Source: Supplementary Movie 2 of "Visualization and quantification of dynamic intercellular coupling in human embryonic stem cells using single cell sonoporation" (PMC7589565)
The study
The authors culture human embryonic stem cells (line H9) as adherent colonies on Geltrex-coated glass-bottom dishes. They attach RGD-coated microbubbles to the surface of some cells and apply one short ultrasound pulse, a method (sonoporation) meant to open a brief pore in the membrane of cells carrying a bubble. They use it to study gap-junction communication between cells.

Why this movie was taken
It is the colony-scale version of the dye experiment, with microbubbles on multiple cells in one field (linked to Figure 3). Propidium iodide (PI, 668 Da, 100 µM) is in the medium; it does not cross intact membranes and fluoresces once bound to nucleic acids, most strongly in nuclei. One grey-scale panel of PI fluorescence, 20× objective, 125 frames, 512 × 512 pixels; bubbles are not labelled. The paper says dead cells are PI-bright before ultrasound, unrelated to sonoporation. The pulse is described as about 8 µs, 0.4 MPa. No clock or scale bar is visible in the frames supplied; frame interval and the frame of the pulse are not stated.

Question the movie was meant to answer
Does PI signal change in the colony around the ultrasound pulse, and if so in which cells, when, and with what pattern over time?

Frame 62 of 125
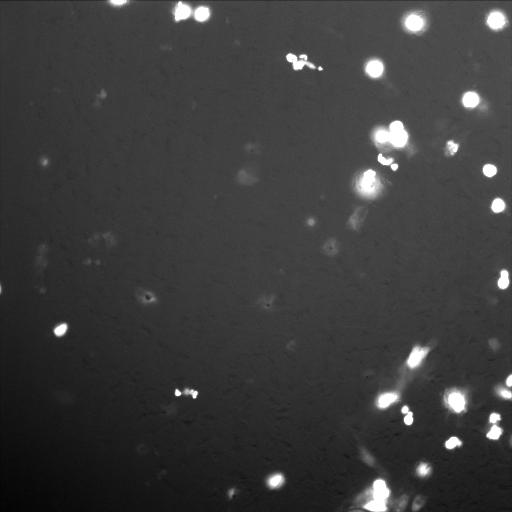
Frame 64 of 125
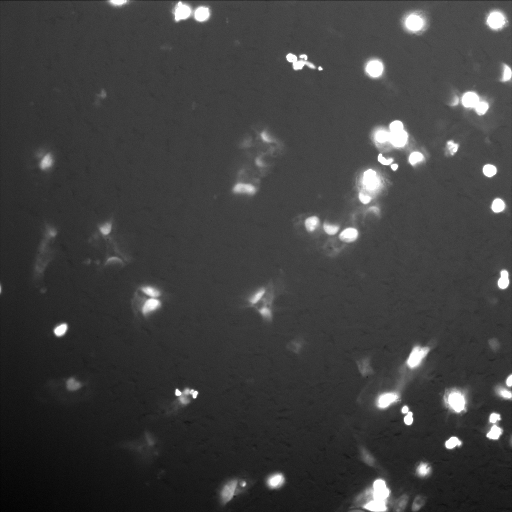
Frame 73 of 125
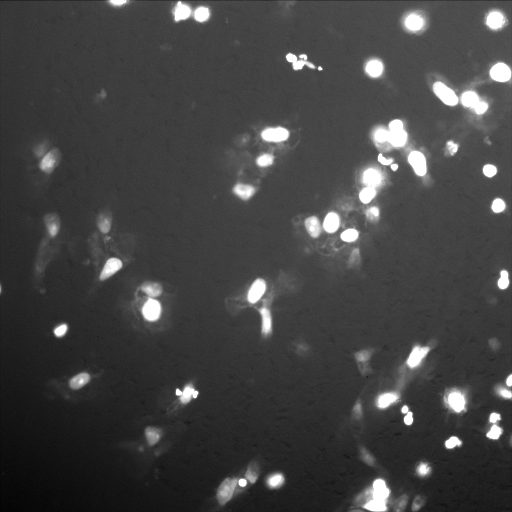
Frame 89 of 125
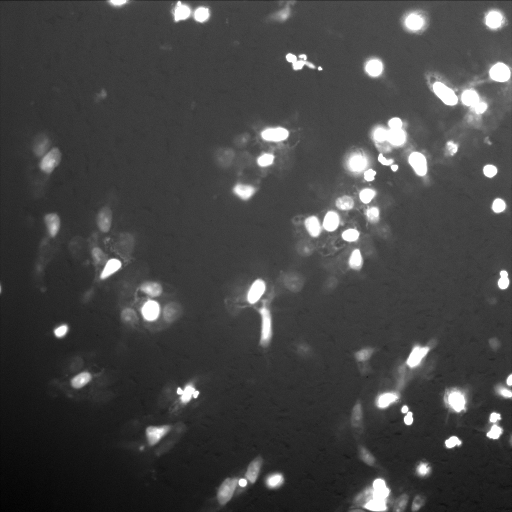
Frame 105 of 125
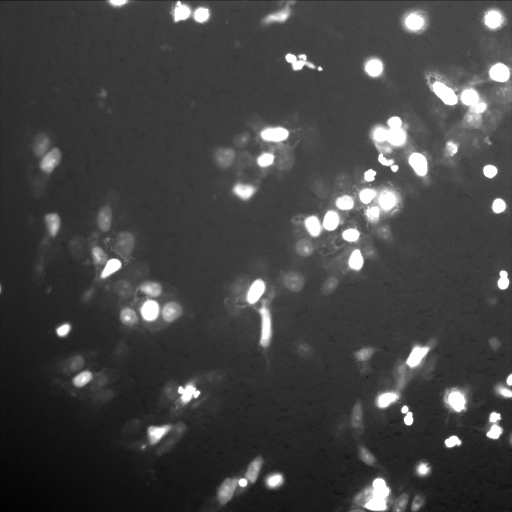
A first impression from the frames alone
Late starters that go on to near-complete loading. Seen: the mottled nucleus appears around frames 71-73, well after the pulse, then brightens until its detail is almost masked by about frame 105. The wedge-shaped one is faint at frames 68-71 and bright by frame 89. Both overtake other late nuclei that stay dim over the same frames. Inference: passive dilution through junctions should usually leave a recipient well below its source, so these cells may be a third class, with delayed membrane failure, pores that enlarge, or very strong coupling to a source held at bath concentration.

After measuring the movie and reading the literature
Late-filling nuclei probably are strongly coupled neighbours
Two cell nuclei that began to take up dye seconds after an ultrasound pulse, and later turned solid white, rose like neighbours receiving dye from a punctured cell, but the route was not tested and white here is only the ceiling of the display.

The decisive tests, a junction blocker and a large dextran, are not available in these movies, so how dye entered these two nuclei is inferred, not shown.

What is seen: an ultrasound pulse punctures bubble-bearing cells and propidium lights their nuclei. The pulse falls between frames 61 and 62. Two of two named nuclei rise late and steeply, peaking at 11.4 and 8.0 grey levels per frame at frames 82 and 84, against about 1-3 for seven dim neighbours. Signal begins at frames 63-65, not 71-73; at an inferred 5.2 s per frame, the lag is about 5-20 s. The end point is clipped at 255. Fig. 3D shows the mottled nucleus greyer than bright neighbours, but the wedge nearly white.

They are not a pair apart. Of 43 brightening peaks starting at frame 64 or later, seven clip only at frame 80 or later, one of them a drifting dead cell. In Movie 1, five of 14 peaks behave this way; in Movie 5, five of 34 listed. Movie 4 is a crop of this very field, and the paper plots two of its late starters as gap-junction recipients reaching about half the source level. The wedge rises about twice as fast as those, so it may go higher.

For transfer: the wedge fills as an ordered front from the side facing an already loaded nucleus. The paper says propidium is far brighter in nuclei and that coupling is uneven, which could explain why some neighbours fill strongly.

Against it, or neutral: a bubble beside the wedge vanished with the pulse. Its spot gained only 6 levels, against 22-42 at points in two productive sites. A lost shadow could explain that, but the two numbers were measured differently, so a small leak stays possible. The slopes kept rising until near clipping, so the predicted decelerating pore curve was not seen. The lagged two-stage fit suits both nuclei but cannot tell transfer from a slow leak, and did not win for every comparison nucleus. One nucleus at the top edge started at frame 72 with no visible source. The mottled nucleus lay under a drifting dead cell, so its early route is less certain.

Nearest other paper opened: in HeLa, punctured cells follow an exponential rise and 30 nearby unpunctured cells take up almost none.

Verdict: the late rise is real; the onset was late-called and the end point clipped. Strong coupling is the best reading (about 75%), slow leak the main rival (about 18%). A third class is not supported. Interest is low, because the paper already plots equivalent cells of this field.

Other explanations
1. Slow direct leak from the pulse, alone or added to transfer (about 18%). For: a dark spot at (348,258) beside the wedge vanished at frame 62, and Fig. 3A shows an unarrowed dot at about the matching place. Two dark spots at about (355,218) and (362,214) lie near the mottled cell. Against: the wedge spot stepped only +6.2 then 6.7 and 7.9, while points at two productive sites gained 22-42 in one frame. The lost shadow may explain +6.2, but the -7.0 shadow is a filtered minimum and +6.2 a mean, so a small true gain is not excluded; the spot then rose to 35 by frame 71. Pores are cited as lasting 2-5 s, about one frame.
2. Delayed membrane failure (about 4%). For: slope rises to frames 82-84. Against: onset 1-3 frames after the pulse, no jump, ordered front in the wedge.
3. Pores enlarging over minutes (about 2%). Against: brighter unclipped edge pixels have flat then falling slope from about frame 78 to 110, but they are threshold-selected and glare-contaminated.
4. Pure artefact of the rise (<1%); clipping as a contributor to 'near-complete' is shown.
5. Source held at bath concentration by an open pore: not tested, not excluded.

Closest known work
Nearest: PMC7589565 (source, opened): same field, two other late neighbours plotted and fitted as gap-junction recipients (Fig. 5). Left as new: only that these two nuclei are similar, and that a bubble beside the wedge vanished with little prompt signal.
PMC5832802 (opened at matched passages): HeLa, one pulse; PI in sonoporated cells fitted by a recovery exponential, slower at lower pressure; 30 nearby non-sonoporated cells took up almost none. Same: uptake rate varies between directly hit cells. Differs: no late-filling neighbours in the passages read.
PMC12663178 (abstract only): E. coli, PI uptake faster near the cavitation centre; direct breach only.
PMC5964096 (abstract only): Dictyostelium laser wounds close in 2-4 s.
PMC7933147 (abstract only): effects after resealing.
Eight searches (five on sonoporation, three on dye transfer) returned no title or opening describing late, strong PI filling as a third class.

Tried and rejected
First mottled baseline (frames 51-60) was corrupted by the drifting dead cell (sd 57); redone with 59-61. Kinetic fits hit bounds; no rate constants claimed. Slope histogram of 61 peaks: broad, with a sparse gap near 13-22 grey/frame; the two nuclei sit on the slow side with other late fillers, no third cluster shown. Peaks include some dead-cell cases, e.g. (423,183). Movie 3 was not matched as a crop of Movies 1, 2 or 5 (r 0.64-0.72). Frame-by-frame alignment of Movie 4 to the main movie is only approximate because Movie 4 is red-saturated.
Corrected on review: the comparison bubble sites were two, not three; the shadow match is not like for like; the Fig. 5 time labels were not frame-matched.

